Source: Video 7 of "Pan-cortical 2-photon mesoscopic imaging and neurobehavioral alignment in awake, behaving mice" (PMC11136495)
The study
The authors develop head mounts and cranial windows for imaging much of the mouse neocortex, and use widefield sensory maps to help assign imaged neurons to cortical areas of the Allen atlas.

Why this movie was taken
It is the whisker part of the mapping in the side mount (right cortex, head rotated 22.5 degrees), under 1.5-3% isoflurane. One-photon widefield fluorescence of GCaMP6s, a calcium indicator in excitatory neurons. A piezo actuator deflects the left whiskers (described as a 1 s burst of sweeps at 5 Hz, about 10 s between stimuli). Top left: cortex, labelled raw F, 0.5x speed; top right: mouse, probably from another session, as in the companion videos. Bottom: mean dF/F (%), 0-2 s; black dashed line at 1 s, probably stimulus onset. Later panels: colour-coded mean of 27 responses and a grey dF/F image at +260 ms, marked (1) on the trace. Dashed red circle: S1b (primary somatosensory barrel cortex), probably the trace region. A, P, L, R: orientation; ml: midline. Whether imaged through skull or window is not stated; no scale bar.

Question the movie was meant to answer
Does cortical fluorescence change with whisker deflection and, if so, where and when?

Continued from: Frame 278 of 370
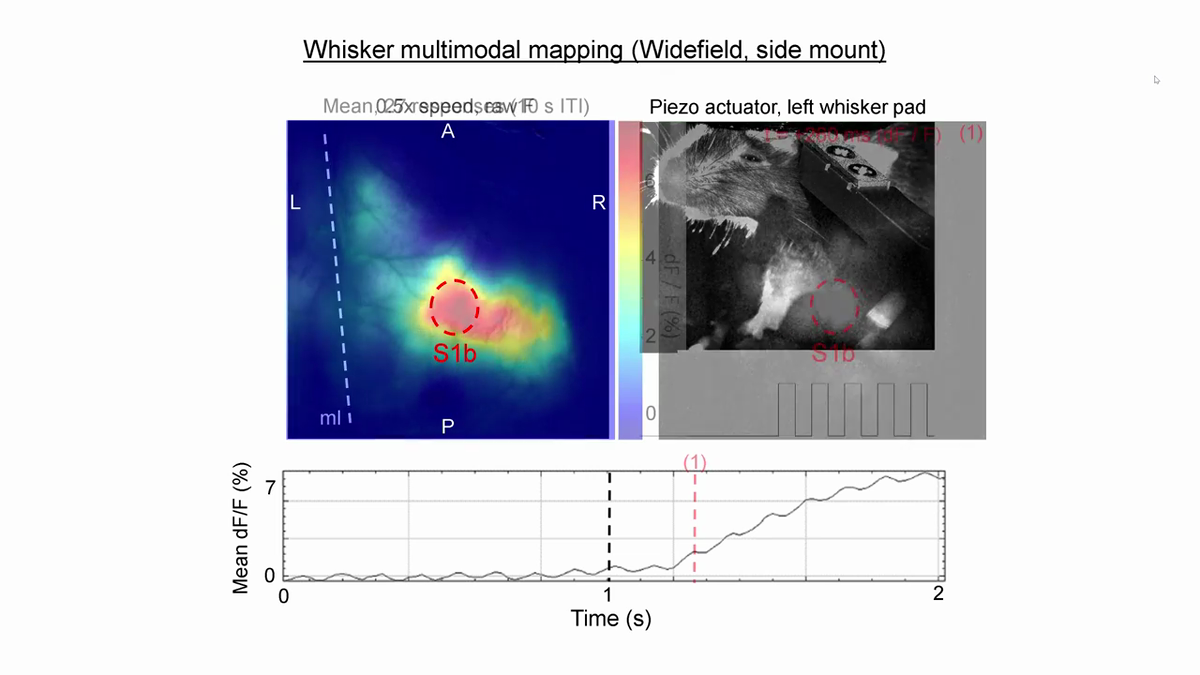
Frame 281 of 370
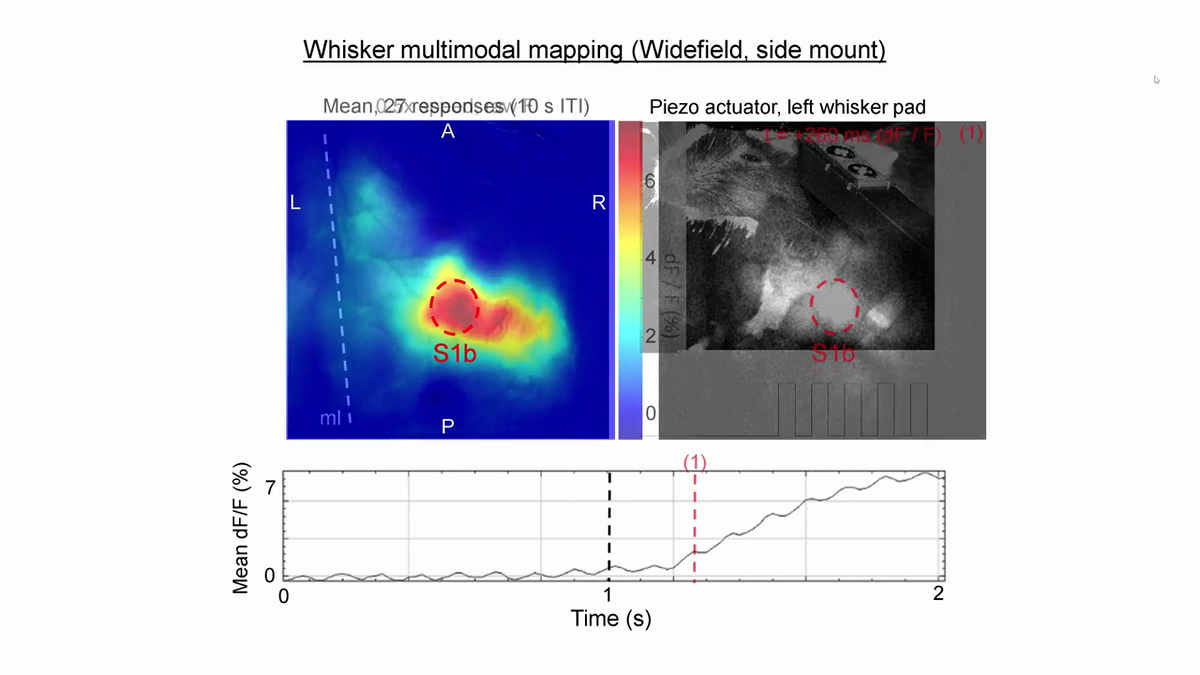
The cortex shows no new activity, because the recording is still held at 2 s, but the 27-response average now ranks its areas more clearly. S1b holds the peak, toward the posterolateral side of the circle at the top of the dF/F scale, a little over 7%, and a separate posterolateral focus follows at about 7%. This ranking fits S1b as the main target of whisker input, with S2 or another lateral area strongly co-recruited, though peak size alone cannot show which fired first.

The +260 ms dF/F image is beginning to show through, and S1b and the cortex around it are brighter than the surrounding cortex. This supports early S1b recruitment, when mean dF/F is only about 2%. The fading forelimb overlaps the cortex in front of S1b and beside it, so the extent of the early response, and whether the lateral focus has joined yet, cannot be judged.

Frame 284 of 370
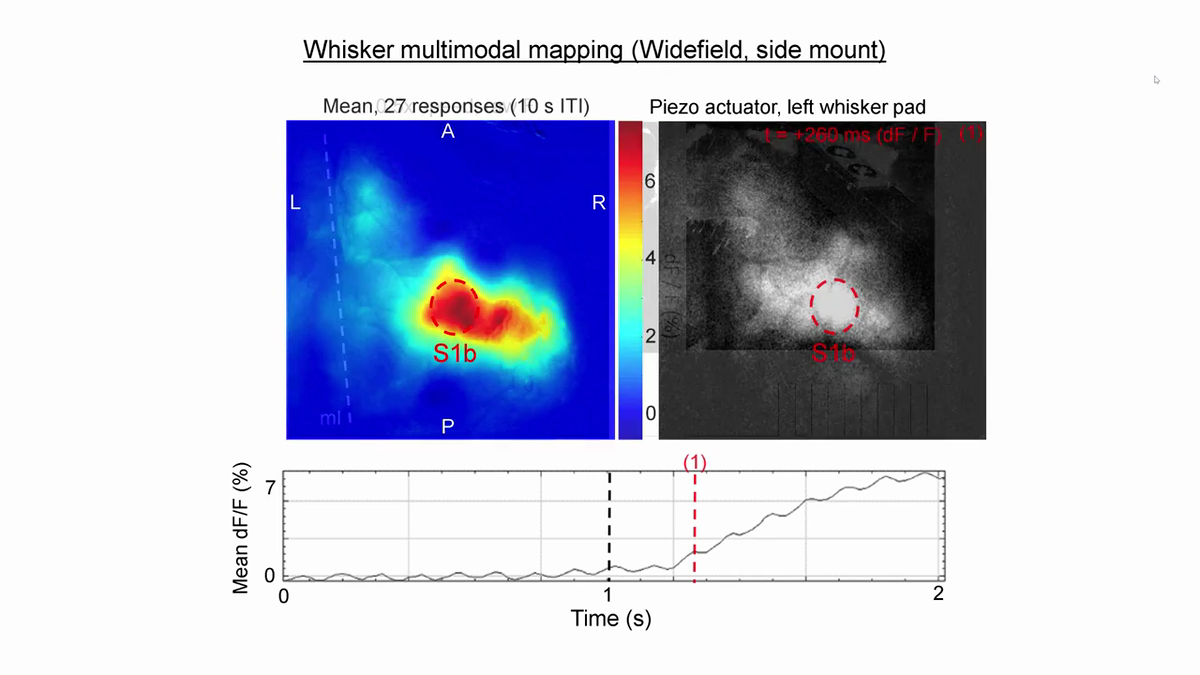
The cortex is still held at 2 s, but the clearing +260 ms dF/F image now shows the balance between areas early in the burst. S1b is the brightest area, while the posterolateral focus shows only moderate signal; in the 27-response map that focus nearly matches S1b, about 7% against a little over 7%. This invites the reading that S1b leads and lateral cortex builds up later, but the recording itself argues against it: lateral fluorescence started to rise together with S1b and then kept pace with S1b's dF/F throughout. In anaesthetised mice S2 follows S1 by only about 3 ms, with responses of similar size (PMC6972923), a delay this recording could not resolve. The two images also use different scales, and the fading mouse view still overlaps the early one.

The anteromedial patch stays near 2% in the average as the raw image clears, which strengthens the case for a stimulus-locked response, possibly in whisker motor cortex. A diffuse signal reaches that way at 260 ms too, but this cortex had already brightened before the step, so slow activity under isoflurane could account for part of it.

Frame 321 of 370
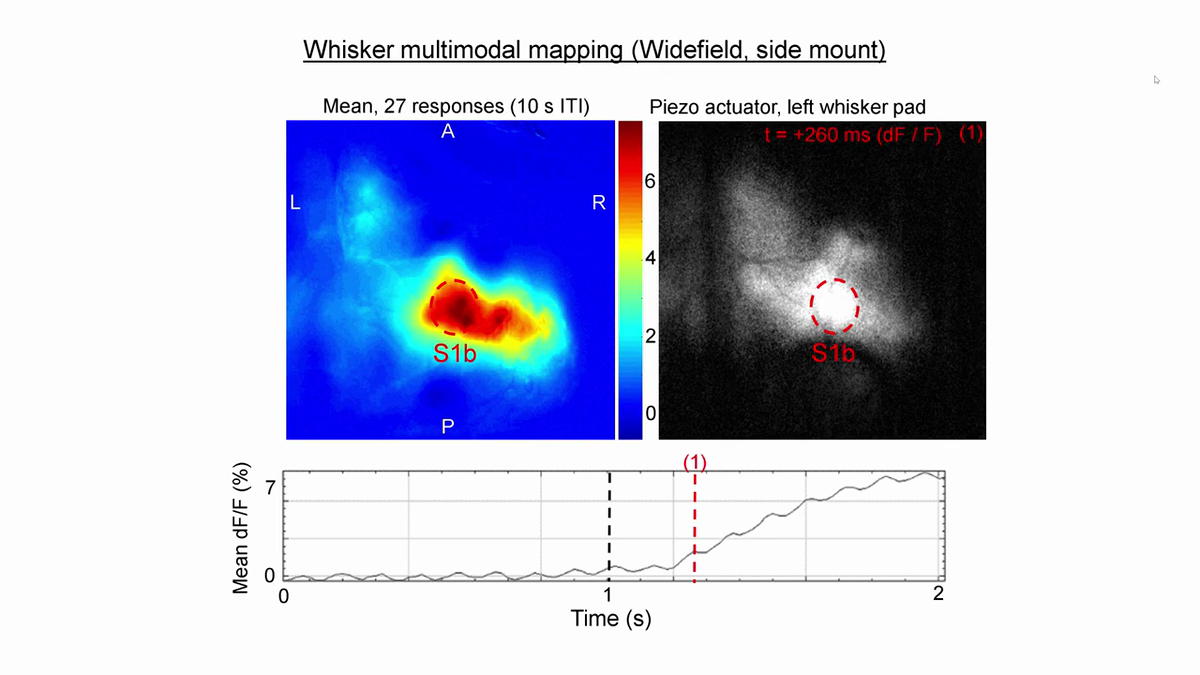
The cortex is still held at 2 s, but both images are now clear, and they differ in which neighbours accompany S1b. At +260 ms S1b is by far the brightest area, and the arm of cortex medial to it outshines the posterolateral cortex. In the 27-response map the order reverses: the posterolateral focus reaches about 7%, close to S1b's peak, while the medial side falls to roughly 2%. This probably reflects one trial against many more than early against late. The +260 ms image closely resembles the example recording minus its earlier baseline, and in that recording the medial cortex had already brightened before the step. Spontaneous activity under isoflurane would stay in a single trial and average out over 27, leaving the stimulus-locked lateral response. S1b's dominance at +260 ms is the secure part, and I see no good evidence that lateral cortex, perhaps S2, gains most over repeated sweeps.

The anteromedial patch, about 2%, is separated from S1b by cortex at about 1.1-1.5%, which argues against scatter and fits whisker motor cortex. Its presence at +260 ms is weaker evidence, since part of it preceded the stimulus.

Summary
Whisker deflection sends spikes through brainstem and thalamus to the opposite barrel cortex (known from other work), where excitatory neurons admit calcium and GCaMP6s brightens. From 0 to 1 s, S1b stayed near baseline with a small ripple of about 8.5 per second that was shared across the imaged cortex. Other cortex, especially an anteromedial band and the cortex medial to S1b, brightened before the piezo step, probably through slow activity under isoflurane. After the marked onset at 1 s, mean dF/F stayed just under 1% until about 1.2 s, then rose to 2% at 1.26 s, 5.5% at 1.57 s and 8% at 1.95 s. The five sweeps merged into one climb, probably because calcium and indicator signal accumulated between them. The late flattening fits clearance catching up with entry, or adaptation. Posterolateral cortex began to rise with S1b and kept pace with it, while anteromedial cortex levelled off earlier. In the 27-response map, S1b peaked a little above 7%, a posterolateral focus reached about 7%, and an anteromedial patch about 2%. Recovery was not shown.

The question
Yes, cortical fluorescence rises with whisker deflection. The movie answers "where" clearly for S1b and "when" only partly. S1b is dim before the stimulus (frame 67), brightest during it (frame 144), and peaks in the 27-response map (frame 321), where posterolateral and anteromedial cortex also respond. Assigning these to S2 and whisker motor cortex is my guess, since neither is outlined. The steep rise starts about 0.2 s after the dashed line, or nearly 0.3 s after the drawn step, so true latency is uncertain. With no sham stimulus, piezo sound is not excluded: A1 in the companion side-mount tone map lies near the outer end of the lateral focus. S1b's dominance favours touch as the main drive.

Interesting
1. Posterolateral cortex is weak beside S1b at +260 ms but nearly matches it in the average (frame 321). That looks like late recruitment, yet in the recording its signal rises with S1b and in proportion to it. The +260 ms image is probably one trial carrying spontaneous medial activity, so the contrast is more likely single trial against average. Moderately sure. In other work S2 lags S1 by only about 3 ms (PMC6972923). Test: average regional time courses over all trials, silence S1b, and run the piezo without touching whiskers.

2. The anteromedial patch (about 2%) is separated from S1b by weaker cortex, which argues against scatter. It may be whisker motor cortex, but similar cortex brightened before the step. Moderately sure it is stimulus-locked. Test: shuffle trial times, and map S1b axons or microstimulate the patch.

3. The ripple persists through the response, appears in all regions and does not match 5 Hz. It equals about 510 beats per minute, within the range for isoflurane-anaesthetised mice (PMC8558381), and runs faster, about 11 per second, in the dorsal-mount whisker recording. Heartbeat is the likeliest source, with an acquisition artefact still possible. Its survival suits a trace that is one trial averaged over S1b, as companion videos label theirs. Moderate confidence. Test: record ECG and calcium-independent reflectance.

